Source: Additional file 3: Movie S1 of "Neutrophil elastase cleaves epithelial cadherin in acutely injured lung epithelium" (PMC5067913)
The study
Neutrophil elastase (NE) is a protease released by neutrophils in inflamed lungs. The authors ask whether it acts on E-cadherin, a cell-cell adhesion protein, using protein extracts, cultured lung epithelial cells, mice with bacterial pneumonia and patient lung lavage fluid.

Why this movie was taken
To follow living cells over time after adding the enzyme. A confluent monolayer of the human bronchial epithelial line 16HBE is exposed to purified human NE (200 nM) at 37 °C and 5 % CO2. This is a single bright-field (phase-contrast) view in grey, with no fluorescent channel shown; companion movies show E-cadherin immunofluorescence. The methods give one image every 15 min for 6 h with 10X magnification; the file has 20 frames and no printed clock or scale bar, so exact frame times are unsure. Whether the first frame precedes NE addition is not stated.

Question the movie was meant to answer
Does the shape or arrangement of the cells in the monolayer change after NE is added, and if so, when and where?

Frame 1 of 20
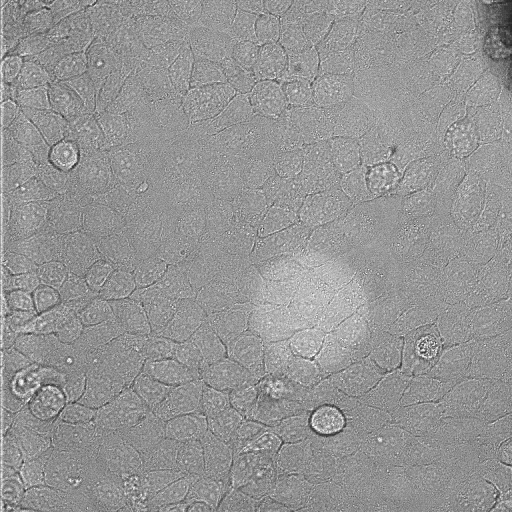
The bronchial epithelial cells form a closed sheet, the arrangement that in the airway acts as a barrier between air and tissue. Each cell is held to its neighbours by E-cadherin, whose extracellular domains bind across the cell gap while its cytoplasmic tail links through catenins to the actin cortex. Adhesion therefore balances cortical contractility and keeps the cells spread and polygonal. Neutrophil elastase is a serine protease that can cut exposed proteins at the cell surface, so the experiment asks whether the sheet keeps its cohesion under 200 nM enzyme. E-cadherin itself is not visible here; contrast comes from cell thickness and refractive edges, so only the mechanical outcome can be read.

At this point the monolayer is essentially intact. Flattened cells abut along thin, continuous borders with no clear gaps, and many borders are faint, as expected where thin cells meet at similar height. A few cells are already rounded: smooth, refractile ones may be in mitosis or loosely attached, while coarsely granular ones, including two in the close-up, are probably stressed or dying. Such scattered cells are common in dense cultures and cannot be credited to elastase, especially since this frame may precede its addition. They set the baseline against which any spreading retraction should be judged.

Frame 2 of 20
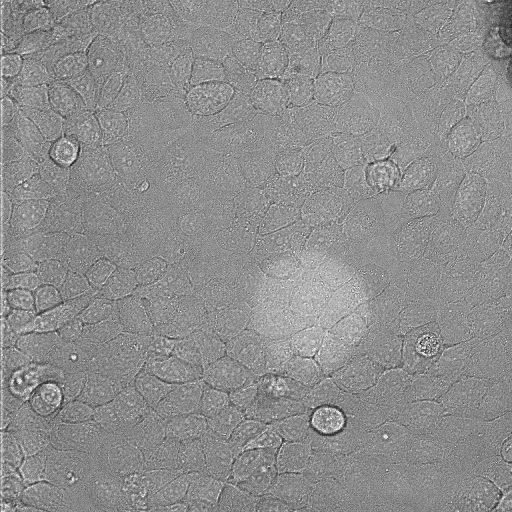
The sheet still holds together, with neighbours in contact and no clear gaps, so adhesion still resists the cells' contractile tension. A few cells are subtly changing shape within it: a large cell in the upper part of the sheet has gone from angular to a smoother oval, and several cells near the granular pair now show more distinct, curved outlines. Such rounding would fit cortical tension starting to outweigh weakened junctions, as early E-cadherin cleavage could produce. It is patchy, however, and ordinary cell movement, early mitotic rounding or a small focus shift could also sharpen borders, so this is not yet an elastase response.

One of the two granular cells called probably stressed or dying now looks smoother and remains in place between its neighbours, which weakens that reading for it. The other stays compact and refractile, still touching its neighbours. Most rounded cells elsewhere persist unchanged. The exception is the large round cell at the left edge, low in the sheet, where a curved inner border now separates a brighter round part from a paler crescent. This could be two daughters of a cell that was dividing, two overlapping cells, or one cell enclosed by another; one frame cannot tell these apart.

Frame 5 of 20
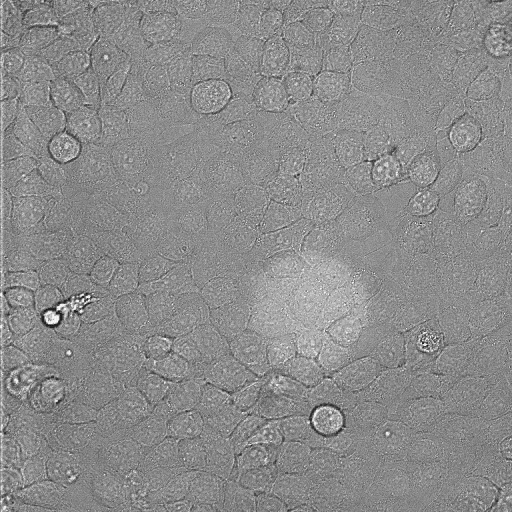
Individual cells are now pulling in and rounding, while the sheet as a whole remains closed. The large oval cell noted earlier has kept contracting toward a circle, so its change was more than a focus shift. Near the compact granular cell, two neighbours shrink stepwise from angular to rounded outlines, and a cell beyond them also becomes more compact. They still touch at narrow contacts, with no clear gap between them. Several neighbours rounding together is harder to explain by mitosis alone. It fits cortical tension exceeding weakened adhesion, but loss of E-cadherin across the whole sheet has not come first: a companion E-cadherin movie whose cells match this field shows the border network still largely in place at this frame, with breaks mainly where cells are rounding. The early rounding may therefore reflect local cleavage, weaker matrix grip or raised contractility; in endothelial cells elastase increases myosin light-chain phosphorylation through PAR2 and Rho kinase (PMC9332277).

A separate, faster event occurs at the left of the sheet: an elongated cell becomes granular, then collapses into a small refractile ball with a beaded trail. This looks like blebbing death or abrupt detachment, and a single case cannot be credited to elastase. The smooth refractile sphere low in the sheet has neither divided nor respread. The partitioned round cell at the left edge instead loses its dark rim and begins to flatten, so not every shape change is toward rounding.

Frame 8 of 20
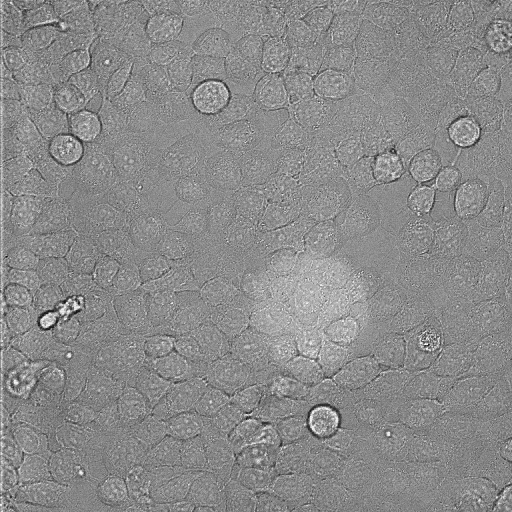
Rounding is now spreading from cell to cell, and the first small gaps are opening, while most of the sheet still holds together. The large oval cell has become nearly circular with a sharp refractile edge, and a polygonal neighbour of the rounded cell at the upper left has drawn into a second sphere against it. Beside that new sphere the shrinking cells leave a small smooth space with sharp concave edges. In the cluster around the compact granular cell, another small cell has become round, and a thin strand links it to the sphere above. That strand is probably a membrane tether or retraction fibre, left where the cell bodies pulled in but a small contact held. Similar bounded spaces between these cells are probably gaps too, although very thin cytoplasm could still cover parts of them. Low in the sheet near the left edge, one cell also begins to round.

Rounding in neighbouring groups fits progressive loss of surface adhesion under elastase better than scattered mitoses, and none of these newly rounded cells has divided. Without a control, this remains an inference.

The collapsed cell at the left has elongated while its beaded trail shortened into a lump. It stays in place, so complete detachment now looks less likely than shrinkage or death. The partitioned round cell below it has flattened almost into the sheet, the reverse of the general trend.

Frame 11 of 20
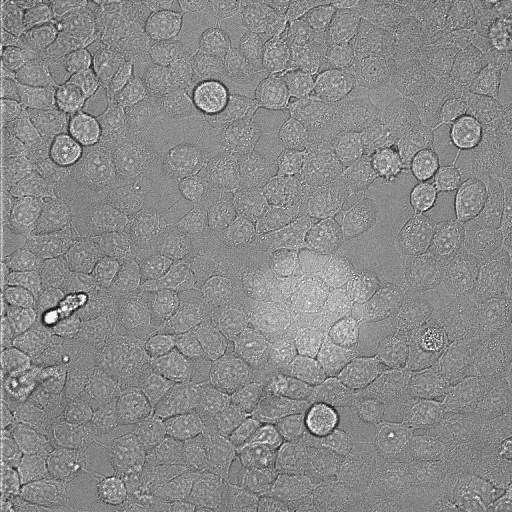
Retraction has moved from scattered cells into much of the upper and central sheet, and the monolayer is losing continuity there. To the left of centre, two spread cells draw into compact, rounded bodies over successive frames. Nearby smooth areas become better defined and are crossed by fine lines, probably retraction fibres pinned to old contacts. The small space beside the upper-left spheres has widened. This favours opening intercellular gaps over simple thinning, although thin lamellae could still cover some areas. Similar spaces and strands appear around the cluster at the right, where the upper sphere now has a second tether. Sharper focus may exaggerate some outlines, but not the progressive shrinkage.

Contractile tension probably now exceeds adhesion at many contacts, as expected if elastase cuts E-cadherin, though matrix adhesions could also be weakening. Surviving tethers suggest adhesion fails piecemeal. The lower sheet is mostly still polygonal and connected, but near its left edge a cell has rounded up, linked by a strand to a neighbour across a smooth space.

The compact granular cell develops short projections along its margin, which could be small blebs or retraction fibres. The newly rounded spheres have neither divided nor detached, further weakening mitosis as the main explanation.

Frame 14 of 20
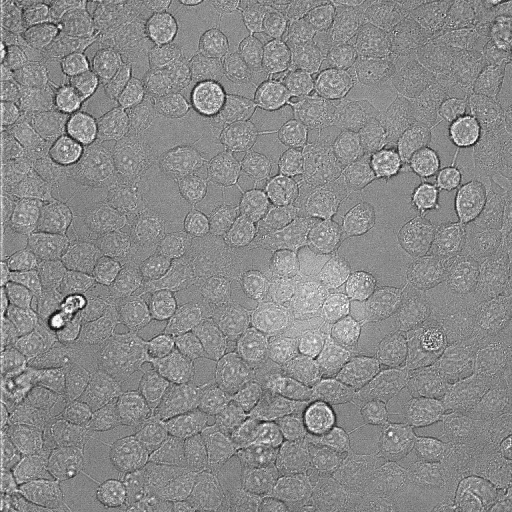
The sheet is breaking up into rounded cells joined by narrow contacts, as retraction reaches neighbours that were still spread. Left of centre, one angular cell contracts first to an oval and then to a refractile sphere, leaving wider cell-poor spaces around it. Farther right, two compact cells stay linked by a straight strand, probably a tether under tension. Rounding now also includes several cells in the middle of the sheet and a few below it. Small sharp-edged spaces have opened in the lower sheet as well, although many cells there remain polygonal.

The cell bodies largely hold position instead of floating away, so some matrix attachment probably survives while lateral contacts fail. In the matched E-cadherin movie the border label begins to thin and break up over these frames, which fits progressive elastase cleavage. Contacts pulled apart for another reason would also lose their border line, and partial matrix detachment could produce similar rounding.

Short projections now edge other rounded cells as well as the granular one. Whether they are small blebs or retraction fibres cannot be told from their outline. The collapsed cell at the left remains in place without respreading.

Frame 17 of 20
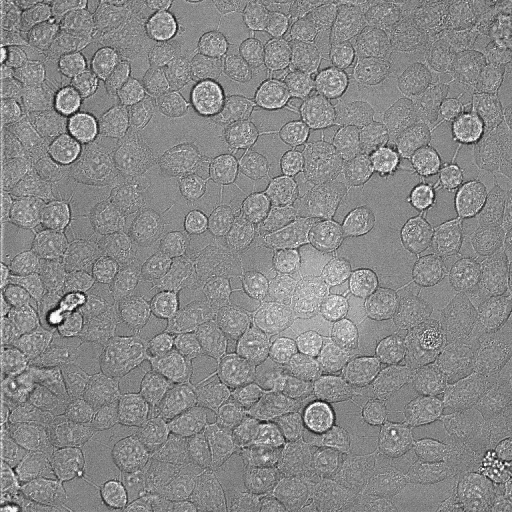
Loss of cohesion is now deepening in the lower sheet, where rounding and small gaps had been local. Below the collapsed cell at the left, a large, faintly outlined spread cell pulls in its margin and becomes a compact body, leaving clearer spaces on either side. Nearby cells retract more modestly and keep narrow corner contacts or fine strands, so junctions again seem to fail piecemeal. Focus alternates from frame to frame over this interval and sharpens some edges, but the cell's shrinkage accounts for the wider spaces.

The lag is clearest at the lower left and lower right; the lower middle has changed at about the same pace as the centre. This uneven progress fits gradual cleavage of adhesion proteins, probably including E-cadherin, with cortical tension opening each weakened contact. Why some areas yield first is unknown; local density or matrix attachment may differ.

The earlier spheres stay in place without dividing, while the granular cell keeps its short spikes and bead-like projections, still undecided between blebs and retraction fibres. At the lower right a coarsely beaded body appears within one frame step, with fine fibres running from its edge toward the sheet. The fibres suggest a spread cell that broke up in place, though dead material drifting in is not excluded. Most retracting cells show no such breakup, so loss of adhesion does not look like a simple result of death.

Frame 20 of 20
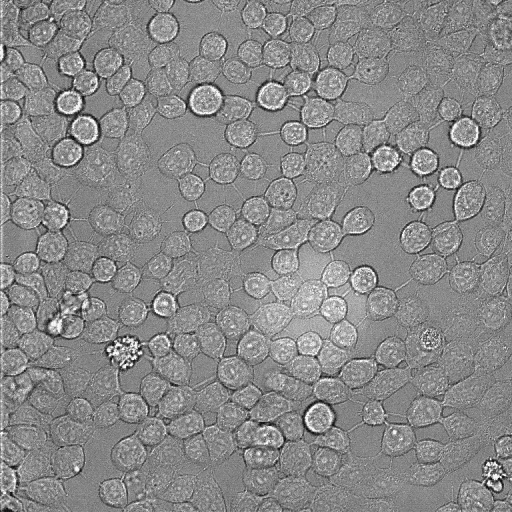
The monolayer ends as a loose network of retracted cells: many bodies across the upper, central and left sheet are rounder, with wider spaces and surviving tethers between them. Parts of the far right and lower sheet remain flatter and more connected, so loss of cohesion is extensive but incomplete. Persistent anchorage suggests that lateral adhesion fails before matrix attachment, consistent with elastase cutting E-cadherin. The matched E-cadherin movie agrees in place as well as time: the border network is broken through the centre and best preserved at the upper right. It cannot tell cleavage from contacts that were pulled apart.

The large cell below the collapsed one behaves differently. Within one frame step it shrinks into a heavily beaded body, leaving trailing fibres and strands to its neighbours, then compacts further. This is probably apoptotic-like blebbing. It is the same cell whose margin I described pulling in, so that retraction may partly reflect dying. The beaded cluster at the lower right also compacts in place, favouring local cell death over drifting debris. The collapsed cell loses refractility, perhaps through membrane rupture. Most rounded cells remain intact, so death accompanies the retraction without explaining it all.

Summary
Bronchial epithelial cells stay flat and closed as a barrier while adhesion, including E-cadherin junctions, balances actomyosin tension. Elastase can cut surface proteins and tip that balance. Times are approximate: the lower value assumes 15 min per frame from frame 1, the higher spreads 20 frames over 6 h.

The sheet starts essentially intact, with a few rounded cells. By frame 5 (1–1.3 h), individual cells and small groups contract while contacts persist. By frame 8 (1.8–2.2 h), the first small gaps and tethers appear at the upper left and in the right-hand cluster, and a cell low at the left begins to round. By frame 11 (2.5–3.2 h), gaps crossed by thin strands open in the upper and central sheet. Retraction reaches more neighbours by frame 14 (3.3–4.1 h), with small gaps low in the sheet too, and deepens there by frame 17 (4–5.1 h); the lower left and lower right lag. By frame 20 (4.8–6 h), a loose network of mostly anchored cells remains, with flatter areas at the far right and lower right. A few cells break down, but most stay intact. One round cell at the left edge does the reverse, flattening into the sheet by about frames 8–11.

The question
Yes, both shape and arrangement change. Flat, polygonal cells become smaller in outline, rounder and more refractile, and a closed sheet becomes a network with gaps. Scattered rounding is clear by frame 5, the first gaps by frame 8, wider separation by frame 11, and extensive loss of cohesion in frames 14–20, mostly in the upper, central and left sheet. The far right and parts of the lower sheet change least.

This movie alone answers the descriptive question but not the causal one: it has no control, NE addition is not timed, and E-cadherin is not visible. The companion movies help. The E-cadherin movie with NE shows the same cells frame for frame. Its border network stays near its starting extent until about frame 13, then falls by a third to a half by frames 19–20, part of it from focus. In the companion movies with NE preincubated with its inhibitor SLPI, or with SLPI alone, the network loses only about a tenth over 49 frames, although their frame interval is unknown. This supports a need for elastase activity in the junction loss; those controls do not show cell shape. Early rounding comes before the sheet-wide loss of border label, so local cleavage, weakened matrix adhesion or altered contractility may act first. Elastase degrades fibronectin on culture substrates (PMC3996324), and in endothelial cells it raises myosin light-chain phosphorylation through PAR2 and Rho kinase (PMC9332277).

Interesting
1. Neighbouring regions respond unequally, and some cells remain flat at the end. In the matched E-cadherin movie, borders survive best at the upper right and least in the centre, and a pale upper-left cell ringed by strong E-cadherin stays spread beside rounded ones. Across the whole field the link between kept label and flatness is weak. Junction maturity, density or matrix attachment may set resistance. Vary seeding density and map E-cadherin, tension and local enzyme activity in the same living field.

2. Separated cells hold position and keep strands to neighbours. Adhesion may fail piecemeal, with desmosomes or residual cadherin holding the last contacts, though some strands may be matrix-bound retraction fibres. I am confident of the strands, not their composition. Label membrane, E-cadherin, desmoplakin and paxillin, then cut strands by laser.

3. Two cells become heavily beaded late, one at the left after being broadly spread and then retracting, and one at the lower right; an elongated cell at the left had already collapsed with a beaded trail by frames 3–5. Most retracted cells stay intact. This could be apoptosis triggered by lost adhesion or direct protease toxicity, or background death. In bronchial epithelium, neutrophil extracellular traps cause both E-cadherin cleavage and apoptosis, limited by the protease inhibitor alpha-1 antitrypsin (PMC9872031). So few events give low confidence. Compare caspase and membrane-integrity reporters with and without NE, an NE inhibitor and a caspase inhibitor.

